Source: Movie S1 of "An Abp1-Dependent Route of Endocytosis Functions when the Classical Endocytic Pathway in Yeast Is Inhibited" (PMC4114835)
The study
The authors use genetics and live-cell imaging in Saccharomyces cerevisiae to examine which proteins are present at sites of endocytosis, and how membrane and fluid are taken up in untreated cells, in mutants and in cells given an actin-disrupting drug.

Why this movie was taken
It belongs to the first part of the study, on the protein composition of individual endocytic sites in wild type cells without drug. The strain (KAY1734) co-expresses Sla1-mRFP (an endocytic adaptor that binds cargo and helps link the coat to the actin polymerization machinery) and Sla2-GFP (an endocytic coat protein). Single panel, one cell. From the tags, red should be Sla1-mRFP, green Sla2-GFP, and yellow or orange overlap of the two; the colours are not labelled in the frames. Exposure 0.5 s per fluorophore, one frame every 2 s, 60 frames, about 120 s in total; no clock is printed. The scale bar is labelled 2, presumably µm.

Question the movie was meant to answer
How do the spots of Sla1 and Sla2 relate to each other in position and over time at individual sites?

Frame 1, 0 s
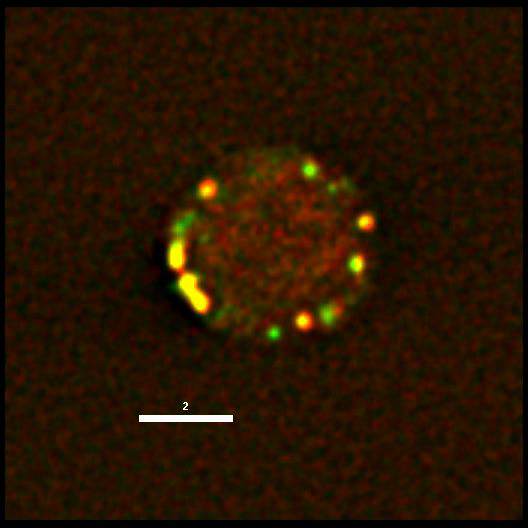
This wild-type yeast cell, filmed near its equator, takes up membrane and fluid through endocytic sites at its cortex, each a transient protein assembly on the plasma membrane. From earlier work, Sla2 joins the coat before or around the time Sla1 does; it binds PI(4,5)P2 and actin, so actin force can pull the membrane inward against turgor. Sla1 binds cargo and restrains the Arp2/3 activator Las17 until the site matures. Actin assembly then drives a tubular invagination, and the coat moves inward and disassembles at about the time of scission. The movie asks whether Sla1 and Sla2 share each site, and in what order they arrive and leave.

The cell already holds many separate sites, apparently not synchronized: most patches contain both proteins, but some are dominated by Sla2-GFP and others are relatively rich in Sla1-mRFP. The Sla2-dominated ones may be young, though one frame cannot give their age, and the ratio also depends on display scaling. Small offsets between the proteins could reflect sequential exposures. Along one arc, intense patches of both proteins merge, probably several crowded sites, perhaps at a polarized region such as an incipient bud; saturation there hides their ratio. Weak signal inside the cell may be unassembled protein or background.

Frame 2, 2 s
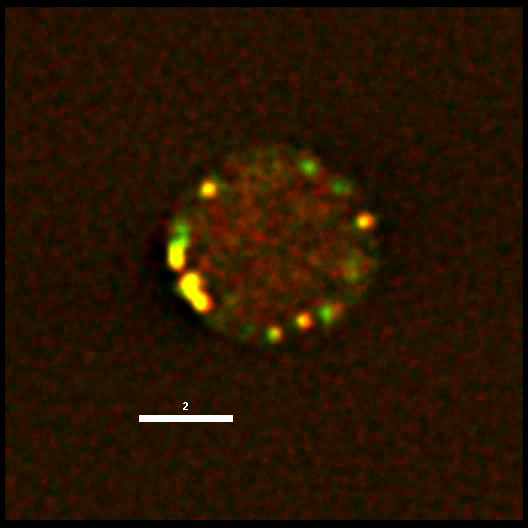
Individual sites are progressing independently, and two appear to be at opposite ends of their lifetime. At the cortex opposite the crowded arc, a patch containing both proteins collapses to a faint, diffuse remnant within one frame. It had already sat slightly inside the line of its neighbours, so this was probably a coat that had moved inward and was disassembling around scission, shedding Sla1 and Sla2 within the same 2 s. Drift out of focus is the main alternative, and the inward step itself was not seen.

Elsewhere, a patch that was almost purely Sla2-GFP now also carries Sla1-mRFP at the same spot. This supports the earlier guess that such patches are young, with Sla1 joining a coat where Sla2 is already detectable, although mRFP may simply be harder to detect at low levels. Other two-protein sites stay fixed at the membrane, as expected before invagination. Another Sla2-dominated patch dims without visibly gaining Sla1, so not every one has yet followed that order.

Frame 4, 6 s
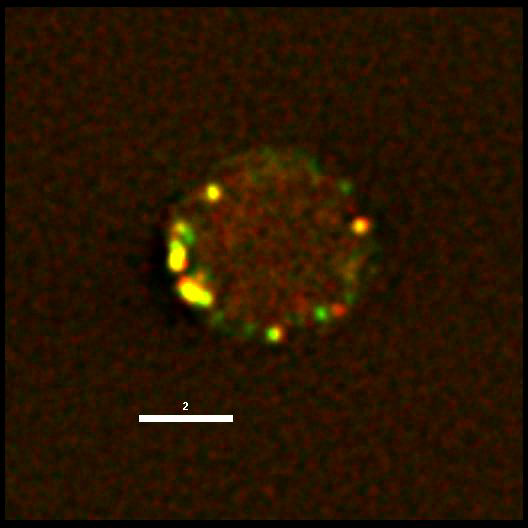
Several sites appear to be finishing internalization, with the two proteins leaving almost together. In the crowded arc, a lobe carrying both Sla1 and Sla2 projects toward the cytoplasm at 4 s and is only a faint, Sla1-tinted remnant by 6 s. This is probably a coat pulled inward by actin and then shed, though crowding makes its origin uncertain. Along the cortex, another two-protein patch fades to a weak, Sla1-rich remnant by 4 s and is lost by 6 s, without clear inward movement. On opposite sides of the cell, two shared patches shift roughly 0.1 µm inward while keeping both proteins, possibly starting to invaginate.

At the arc's upper end, a Sla2-dominated spot gains Sla1, fitting Sla2-first assembly. Two observations complicate that order: a Sla2-only patch vanishes without gaining Sla1 (abortive, or out of focus), and a Sla1-dominated spot strengthens beside a Sla2-rich one. Their roughly 0.4 µm separation suggests separate sites, so composition may vary between sites.

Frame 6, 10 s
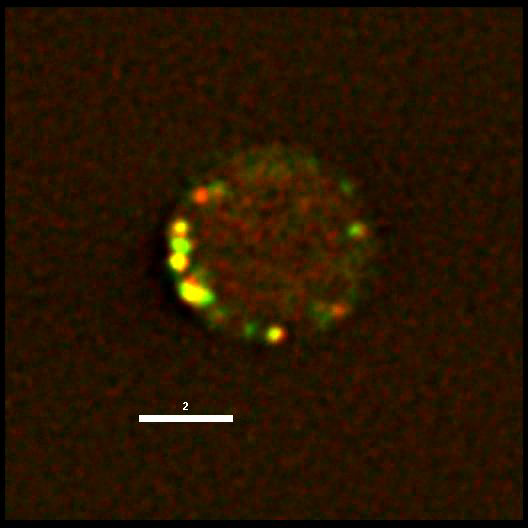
The shared coat on the flank opposite the crowded arc is now being internalized, and it loses Sla1 before Sla2. It has moved steadily inward, by about 0.1 µm up to 6 s and another 0.1 µm by 10 s. Sla1 falls by at least half over these 4 s while Sla2 stays bright until 8 s, and by 10 s Sla2 lies on the cytoplasmic side of the remaining Sla1. Actin is probably pulling the coat in as it comes apart. In averaged tracks from other wild-type cells, Sla2 also moves in ahead of Sla1, which starts leaving during invagination [PMC4357291]. Near the arc's upper end, another shared patch that had already shifted about 0.1 µm inward dims over the same 4 s to a faint trace of both proteins.

About 0.25 µm from that trace, a compact Sla1-dominated spot appears at 8 s and brightens, so visible Sla2 does not precede Sla1 at every site; Sla2 below display threshold remains possible. Across the cell, the earlier Sla2-rich spot fades while its Sla1-dominated neighbour persists, supporting separate sites. A fixed shared patch gains Sla1 relative to Sla2, probably still maturing. In the arc, the upper cluster resolves into three patches, consistent with crowded individual sites.

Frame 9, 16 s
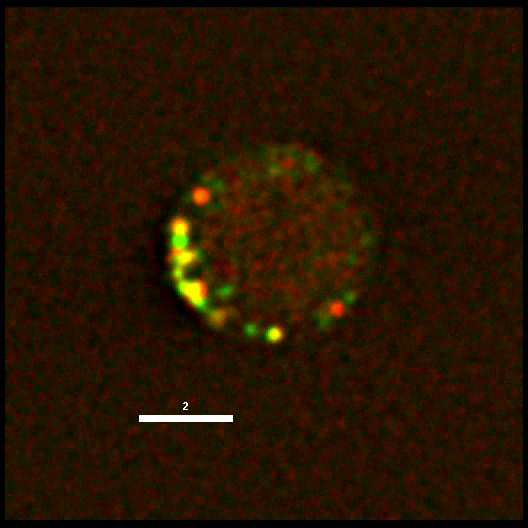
The crowded arc now shows what looks like internalization, with Sla2 leading inward. Its third patch, compact until 12 s, stretches toward the cytoplasm at 14 s, with Sla2 at the inner edge and Sla1 at the membrane side, and is still drawn inward at 16 s. Sequential exposure of a moving coat could exaggerate this offset, although Sla2 leads Sla1 inward in other wild-type cells too [PMC4357291]. Lower down, a Sla2-rich spot separates from the cluster at 14 s; by 16 s a fainter spot, almost without Sla1, lies about 0.4 µm deeper. If it is the same coat, it has gone farther than an invagination normally reaches, so it may already be a released vesicle still carrying some Sla2.

On the opposite flank, the coat that was moving inward at 10 s finishes coming apart: Sla1 is nearly gone by 12 s, leaving a weak Sla2 remnant that is lost by 14 s. At this one site Sla2 therefore outlasts Sla1 by about 2 s.

Meanwhile two Sla1-dominated sites stay fixed and brighten, one about 8 s after it appeared, without gaining comparable Sla2. This makes variable composition more likely than a brief Sla1-first stage, though weak Sla2 could be hidden.

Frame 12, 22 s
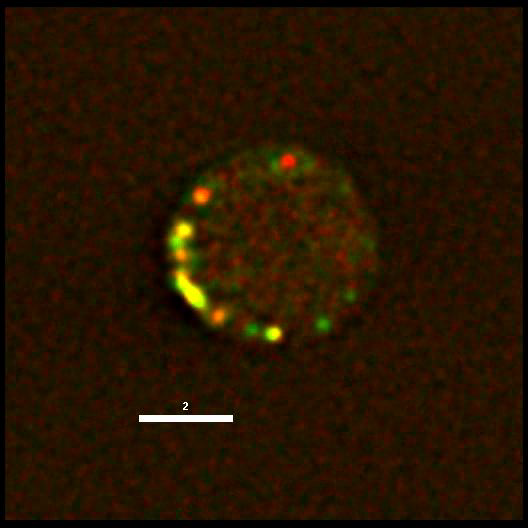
The cell now shows that a Sla1-dominated site can apparently complete internalization with little detectable Sla2. On the flank opposite the arc, the fixed Sla1 spot dims by 18 s, shifts almost 0.2 µm inward by 20 s and is gone at 22 s, as expected of a coat pulled in by actin and then shed. Focus drift would not readily explain the inward step. A separate Sla2-rich spot strengthens beside it, while elsewhere a new Sla1-dominated site appears at 20 s and brightens, further evidence that sites differ in composition.

In the arc, the inward Sla2 lobe fades by 20 s, but Sla1 stays at the membrane through 22 s. The earlier "Sla2-leading" stretch may therefore have been two neighbouring sites rather than one polarized coat. The deeper Sla2 spot appears to have travelled another 0.35 µm into the cytoplasm by 18 s, roughly 0.7 µm from where it separated, and is no longer distinct at 20 s. Elsewhere the actin around wild-type coats moves only about 0.1 µm before scission [PMC4357291], so this was probably a released vesicle losing the last of its coat. At the arc's lower end, a faint shared patch becomes compact and Sla1-rich, probably maturing.

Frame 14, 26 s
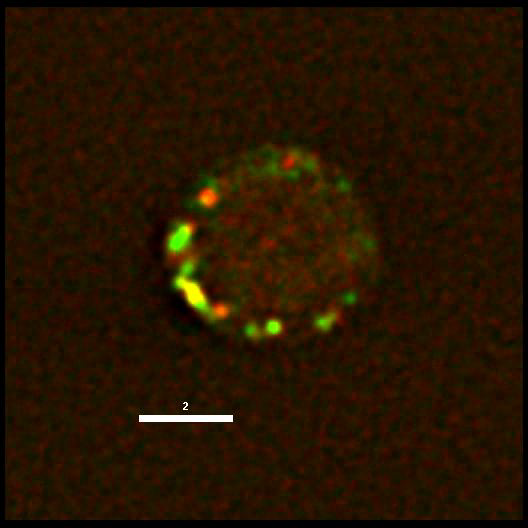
Several coats move inward in this interval, and they do not all lose the two proteins in the same order. At the cortex just beyond the arc's lower end, a compact shared patch shifts about 0.15 µm inward while its Sla1 falls by about half and Sla2 stays strong. This resembles the flank coat at 8-10 s, in which Sla1 also declined first during probable actin-driven invagination, though here the drop is seen in a single frame. The Sla1-rich patch at that end of the arc and the one beyond its upper end also shift inward by about 0.1 µm, yet keep mainly Sla1. Neighbouring sites hold still, so the whole cell is not drifting.

Within the arc, one shared patch turns Sla1-rich by 24 s and is nearly gone by 26 s, while a Sla2-rich neighbour strengthens. Another Sla1-dominated spot fades without clear inward motion, so focus loss remains possible.

Two Sla2-dominated patches gain Sla1, one modestly by 24 s and its neighbour faintly by 26 s, again fitting Sla2-first assembly at some sites.

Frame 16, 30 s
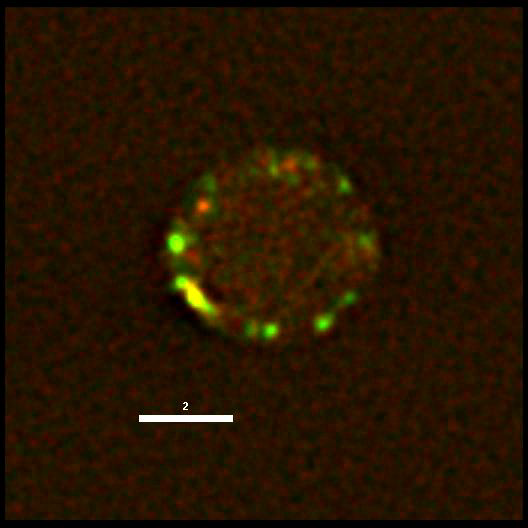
Several coats are probably finishing internalization, again losing Sla1 and Sla2 in different orders. The Sla1-rich patch at the arc's lower end, which had just moved inward, is lost by 28 s, as expected if it was internalized and its coat shed. In the upper patch, the inner lobe loses Sla1 by 28 s and Sla2 by 30 s, while a compact shared site stays at the membrane. Just below, a Sla2-rich spot fades and faint Sla1 remains nearby, possibly another site.

Beyond the arc's upper end, the Sla1-rich spot dims and moves about 0.25 µm, mostly parallel to the cortex, perhaps an internalized coat remnant drifting.

The coat just beyond the arc's lower end is harder to read than at 26 s: its Sla1 partly recovers at 28 s and drops again by 30 s, while its still-bright Sla2 lies slightly closer to the membrane. A partial, reversed pull or a new neighbouring coat could explain this. On the opposite flank, a weak Sla2 site strengthens without obvious Sla1, possibly early in assembly.

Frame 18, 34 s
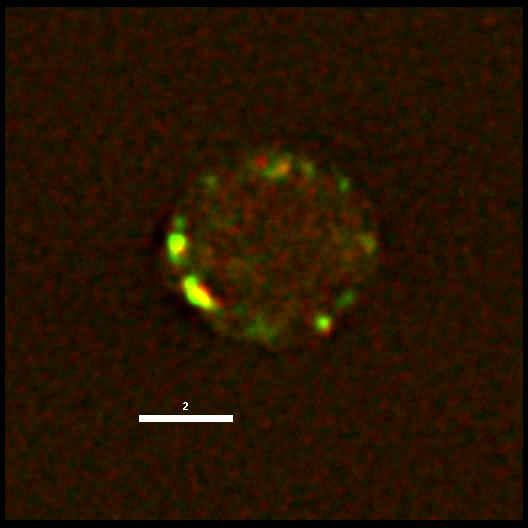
Sites at different ages again diverge, with two Sla2-rich coats gaining Sla1 while others come apart. The bright site beyond the arc's upper end stays fixed at the membrane as Sla1 rises at 32 s and again at 34 s. A compact Sla2-rich site on the opposite flank also acquires Sla1 without moving. Both fit Sla2-first assembly, though the first was a shared site earlier, so a new coat may be forming there.

Near the arc's lower end, the persistent Sla2-rich patch dims at 32 s and is diffuse by 34 s, as is its neighbour. Sla2 thus outlasted Sla1 there by several seconds, but without a fresh inward step, so focus loss remains possible. The displaced Sla1-rich spot is nearly gone by 32 s, supporting a disassembling remnant.

At 34 s, Sla1 is offset the same way at several sites, inward along the arc but outward on the opposite flank, suggesting movement or misregistration between exposures rather than layering within the coat.

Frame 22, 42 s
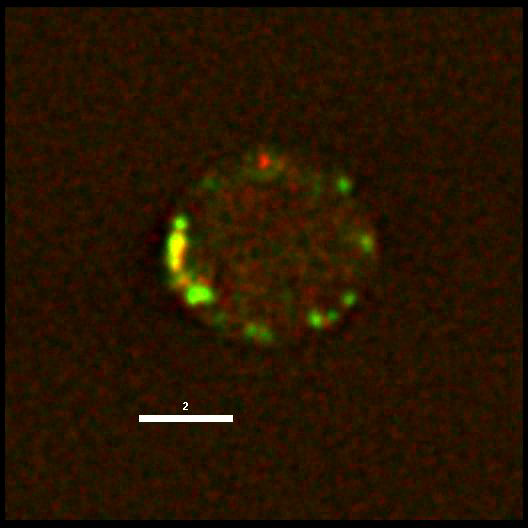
Several Sla2-rich coats are assembling or persisting with little Sla1, while at least one shared coat starts inward. On the opposite flank, the compact site that had acquired Sla1 reaches its strongest Sla1 at about 36 s, then moves steadily: Sla2 goes about 0.15 µm inward by 42 s and Sla1 follows just behind it. Sla1 drops to roughly half by 40 s while Sla2 stays bright, as expected if actin has begun to pull and Sla1 is leaving first. A Sla2 spot emerging beside it could contribute to the shift.

Just below the fixed site beyond the arc's upper end, a weak Sla2 spot at 36-38 s gains Sla1 at 40-42 s, another fit to Sla2-first recruitment. Just above that site, a Sla2 spot brightens steadily with little Sla1, and may be younger. In the arc, the Sla1-rich lower part disappears and the remaining coats turn Sla2-rich by 40-42 s.

Elsewhere, a Sla1-dominated spot persists without comparable Sla2, again favouring variable composition. Near the arc's lower end, Sla2 re-forms as two compact spots, so the earlier dimming may have been partly focus loss, unless these are new sites.

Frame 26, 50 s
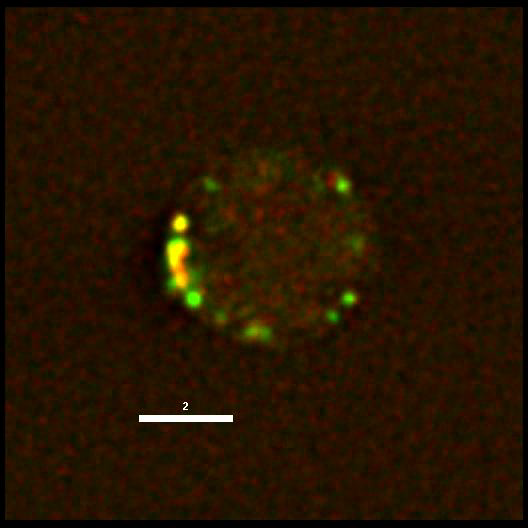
The cell now gives its clearest case of Sla2-first assembly, and a good one of Sla1 leaving first during inward movement. At the arc's upper end, the fixed Sla2-rich spot I thought was young gains Sla1 progressively over 8 s, becoming strongly shared by 50 s. This suggests a maturing coat still held at the plasma membrane.

On the opposite flank, a weak shared site moves about 0.2 µm inward as Sla1 fades, leaving a faint Sla2 remnant. A neighbouring site stays put, so whole-cell drift is unlikely; actin probably pulls this coat inward as it disassembles. Farther along that cortex, the coat already moving inward at 42 s is last seen at 44 s, still with some Sla1, and then disappears, leaving the fixed Sla2 spot that had emerged beside it.

The persistent Sla1-dominated spot also edges about 0.1 µm inward and is nearly gone by 48 s, a second probable internalization with little detectable Sla2. In the arc, the lower Sla2 patch resolves into a compact fixed site beside a fading lobe, again indicating crowding.

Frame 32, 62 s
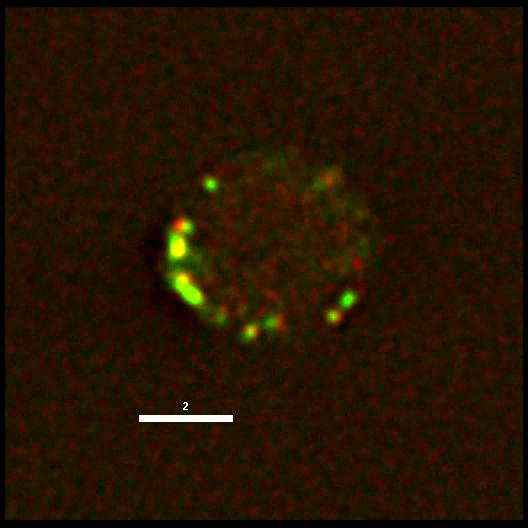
Two more coats show Sla2-first assembly at fixed cortical sites, while older ones probably internalize. On the opposite flank, the lower of two neighbouring Sla2-rich spots stays in place for 12 s and gains Sla1 only from 58 s; being isolated, it is a cleaner example than those in the crowded arc. The upper spot carries Sla1 at 50-56 s, then loses most of it without moving, so Sla1 can come and go on a fixed coat. At the arc's lower end, another Sla2-rich spot gains Sla1 by 60 s.

The site that matured at the arc's upper end keeps both proteins until 56 s, then its Sla2 moves about 0.15 µm inward by 62 s, probably pulled by actin. Sla1 remains at the membrane side. It may mark a neighbouring site, so this does not settle which protein leaves first.

On the upper opposite flank, a Sla2-rich coat moves about 0.15 µm inward between 50 and 56 s and fades at 60-62 s, apparently internalized with little Sla1 of its own. The Sla1-rich spot beside it, about 0.2 µm along the cortex, dims with it and is probably a separate site. In the arc, a Sla1-rich link between patches disappears, opening a gap, while just beyond its upper end a lingering weak Sla2 site brightens, probably still assembling.

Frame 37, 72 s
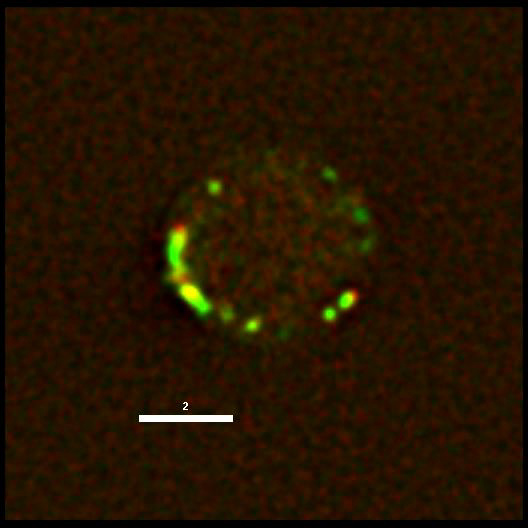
Several coats now start inward together on different parts of the cortex. On the lower opposite flank, the lower of the two neighbouring coats, which carries its strongest Sla1 at 68 s, begins to move at 72 s, when its Sla2 is almost 0.1 µm farther in. The shared site at the bottom of the cell behaves alike, with Sla1 highest at 68-70 s and a shift of about 0.1 µm by 72 s. Just beyond the arc's upper end, the fixed coat that had been assembling also edges nearly 0.1 µm inward. The upper flank coat and others hold still, so actin is probably pulling each of these separately. Sla1 is weaker in the first two coats at 72 s, but one frame cannot separate loss from fluctuation.

The upper flank coat stays fixed as Sla1 returns strongly by 70-72 s. It had carried Sla1 briefly before, so this is not a first arrival.

At the arc's upper end, the inner Sla2 lobe vanishes by 68 s while Sla1 persists at the membrane, strengthening the view that it marks a neighbouring site. Sla2 refills the gap lower in the arc. Faint Sla2 spots without obvious Sla1 appear along the sparse upper opposite flank, probably new coats.

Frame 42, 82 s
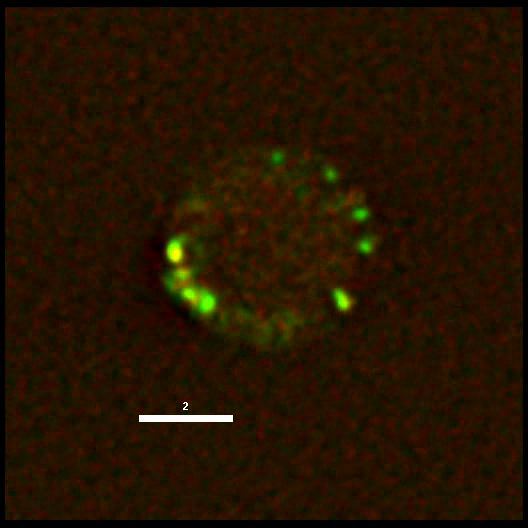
The two coats that started inward at 72 s now complete internalization with both proteins still on them. The lower of the paired flank coats is about 0.15 µm in by 74 s and stays there, carrying Sla1 and Sla2 to 78 s; by 80 s only faint Sla2 is left, and that is gone by 82 s. The bottom coat also reaches about 0.15 µm and then loses both proteins together at 78-80 s. The inward step first makes disassembly around scission more likely than loss of focus. Coats can thus be drawn in with Sla1 aboard, and Sla2 outlasts it only briefly, if at all.

The upper flank coat, strongly shared at 76 s, stretches toward the cytoplasm at 80-82 s, probably also being pulled. The site beyond the arc's upper end moves farther inward as Sla1 fades by 76 s; its Sla2 then slides along the cortex and is faint by 80 s. In the arc, a Sla2-rich tip curls inward at 76-78 s and then fades, leaving a compact shared site, probably another internalization beside a neighbour.

Sla2 spots on the upper opposite flank stay fixed, some brightening, without sustained Sla1, consistent with young coats. A brief Sla1-rich spot beside one again suggests variable composition.

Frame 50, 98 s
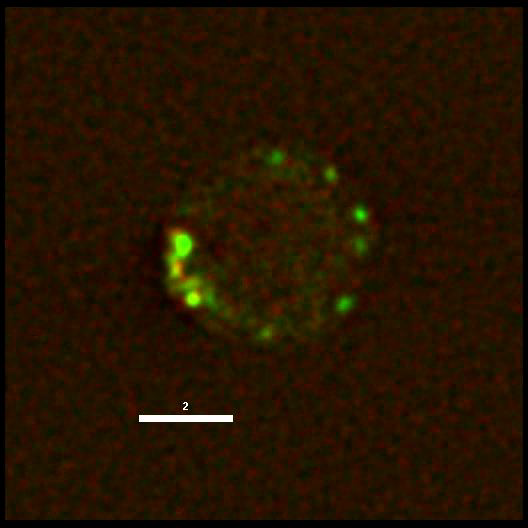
One of the young coats on the opposite flank now goes through most of the sequence at a single isolated site. Sla2 is there first, Sla1 joins by 84 s and is strongest around 86-88 s, while the coat stays at the membrane. From 88 to 94 s Sla2 moves about 0.15 µm inward and Sla1 goes with it, slightly behind. Sla1 is then largely lost by 96 s, and Sla2 dims at 96-98 s. Inward movement therefore begins before Sla1 leaves, and Sla2 outlasts Sla1 by a few seconds, as in published averages of wild-type sites [PMC4357291]. The Sla2-only coat just above stays fixed throughout, so drift does not explain this step; actin has probably been pulling.

The lower flank site loses Sla1 by 88 s, but Sla2 remains at the membrane, perhaps because another coat is assembling there. At the arc's upper end, the shared site holds position until 92 s, then Sla2 moves about 0.15 µm inward by 98 s while some Sla1 stays at the membrane, possibly in a neighbouring site.

A Sla1-dominated spot persists mid-arc from 88 to 96 s, again suggesting variable composition. The topmost Sla2 spot fades and returns, so I should not have counted it as steadily assembling.

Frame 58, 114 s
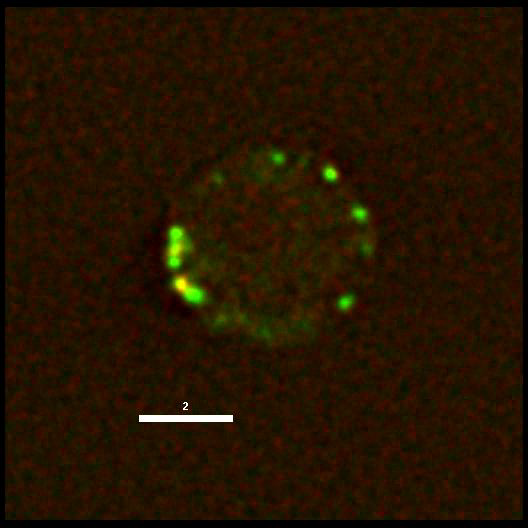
The isolated coat I followed on the opposite flank now completes its cycle: its displaced Sla2 remnant is gone by 100 s, after Sla1 had already left, as expected of disassembly around scission. At the arc's upper end, the Sla2 lobe that had moved inward also breaks up into diffuse signal by 100 s. By 112-114 s compact, mostly Sla2-rich spots line the membrane there, probably new coats.

Lower in the arc, a Sla2-rich site gains Sla1 from 106 s and is strongly shared at 114 s, while the mid-arc Sla1 spot fades. The bright patch beside it becomes Sla2-rich by 106 s without clear inward movement, so loss of Sla1 alone does not prove internalization.

On the upper opposite flank, one fixed site brightens in Sla2 before Sla1 rises, unevenly, from 106 s. Its neighbour stays Sla2-dominated throughout, so the delay before detectable Sla1 probably varies widely. The lower flank site dims, then recovers Sla2, consistent with renewed assembly there.

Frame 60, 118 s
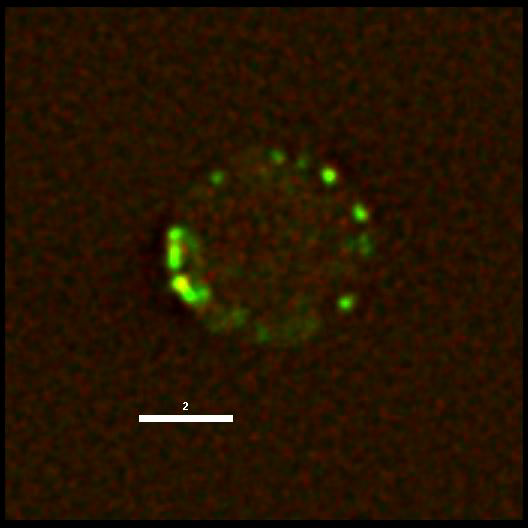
The cell ends the movie with sites still at different stages. In the lower arc, the Sla2-rich coat beside the strongly shared site is compact at 116 s, then extends an Sla2-rich tip toward the cytoplasm at 118 s. Actin may be starting to pull it in, as I suggested for the similar tip at 76-78 s, but crowded neighbours could give the same shape and the movie stops before it resolves. The shared site stays at the membrane. Higher in the arc, Sla1 spreads into the lower patch at 116 s and is weaker by 118 s, too brief a change to order.

On the upper opposite flank, the site that had gained Sla1 keeps both proteins without a clear inward step. Its neighbour, Sla2-dominated for more than 40 s, now shows a faint trace of Sla1 and may at last be recruiting it. A weak Sla2 spot beyond the arc's upper end becomes more compact, probably a young coat.

Overall, Sla1 and Sla2 mostly share sites, with Sla2 often detectable first and sometimes last, but the Sla1-dominated spots show that this order is not uniform.

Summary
This wild-type yeast cell takes up membrane and fluid at separate cortical sites that start and finish independently. From earlier work, Sla2 links membrane to actin, Sla1 binds cargo and restrains Las17, and actin then pulls the coat inward before it disassembles around scission. Here, many coats sit fixed at the membrane, gain Sla1 over several seconds, move 0.1-0.2 µm inward while neighbours hold still, and then fade. Actin is probably pulling them, though it is not labelled.

Sla2-rich coats gained Sla1 in place at 40-50 s (upper arc) and from 58 s (opposite flank). The most complete isolated cycle ran from about 84 to 100 s. Two coats moved in at 68-76 s with both proteins aboard. Other sites kept mainly Sla1, and at least one moved inward that way (18-22 s); one Sla2-rich coat moved in with little Sla1 (50-56 s). Sites crowded one arc throughout. Cortical Sla1-mRFP falls about 3.6-fold over the movie, and Sla1 inside the cell about 4-fold, against about 1.3-fold for cortical Sla2-GFP, so bleaching contributes to the late Sla2 dominance.

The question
The movie answers partly. In position, the answer is fairly clear: most sites carry both proteins, with small offsets that sequential exposures could produce.

In time, Sla2 is often detectable first, but the wait for Sla1 varies: about 8 s in the upper arc, and more than 30 s at an upper-flank site (Sla2 from about 72 s, Sla1 from 106 s). During internalization, Sla1 usually declines first or together with Sla2. It faded during the inward movement at 6-14 s and 36-44 s, and about 2-4 s before Sla2 at 94-100 s, after the coat had already moved in; at the bottom site both left together (78-80 s). This fits averaged tracks in which Sla2 moves first and Sla1 starts leaving during invagination [PMC4357291]. Sla1-dominated spots (10-22 s, 42-48 s, 88-96 s) show that composition varies. One focal plane, 2 s sampling, saturation, mRFP bleaching and crowding prevent firm ordering or a count of site types.

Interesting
1. Sla1-dominated sites may internalize with little Sla2 (20 s, 46 s). Coat composition might be flexible, or Sla2 might fall below detection. Moderately sure the spots are real, since mRFP bleaching would work against them; less sure about internalization. Test: swap the tags, quantify both proteins and add Abp1 as an actin marker.

2. On the lower opposite flank, Sla2 never disappears from 44 to 118 s, although the coat stretches inward at 80-82 s, loses Sla1 by 88 s and later recovers about 0.1 µm along the cortex. This could mean successive coats at a favoured place. Elsewhere, long Sla2-only waits suggest variable Sla1 recruitment, perhaps set by cargo. Low confidence: bleached Sla1 or crowded sites could mimic both. Test: fast 3D or TIRF tracking with Ede1 and labelled cargo.

3. Sites stay concentrated in one arc for about two minutes, suggesting cortical polarity, perhaps before budding; in a budding cell from the same study, Sla1 sites gather in the bud and near its neck. Confident in the clustering, not the cause. Test: co-image Cdc42 activity or septins and follow the cell until it buds.

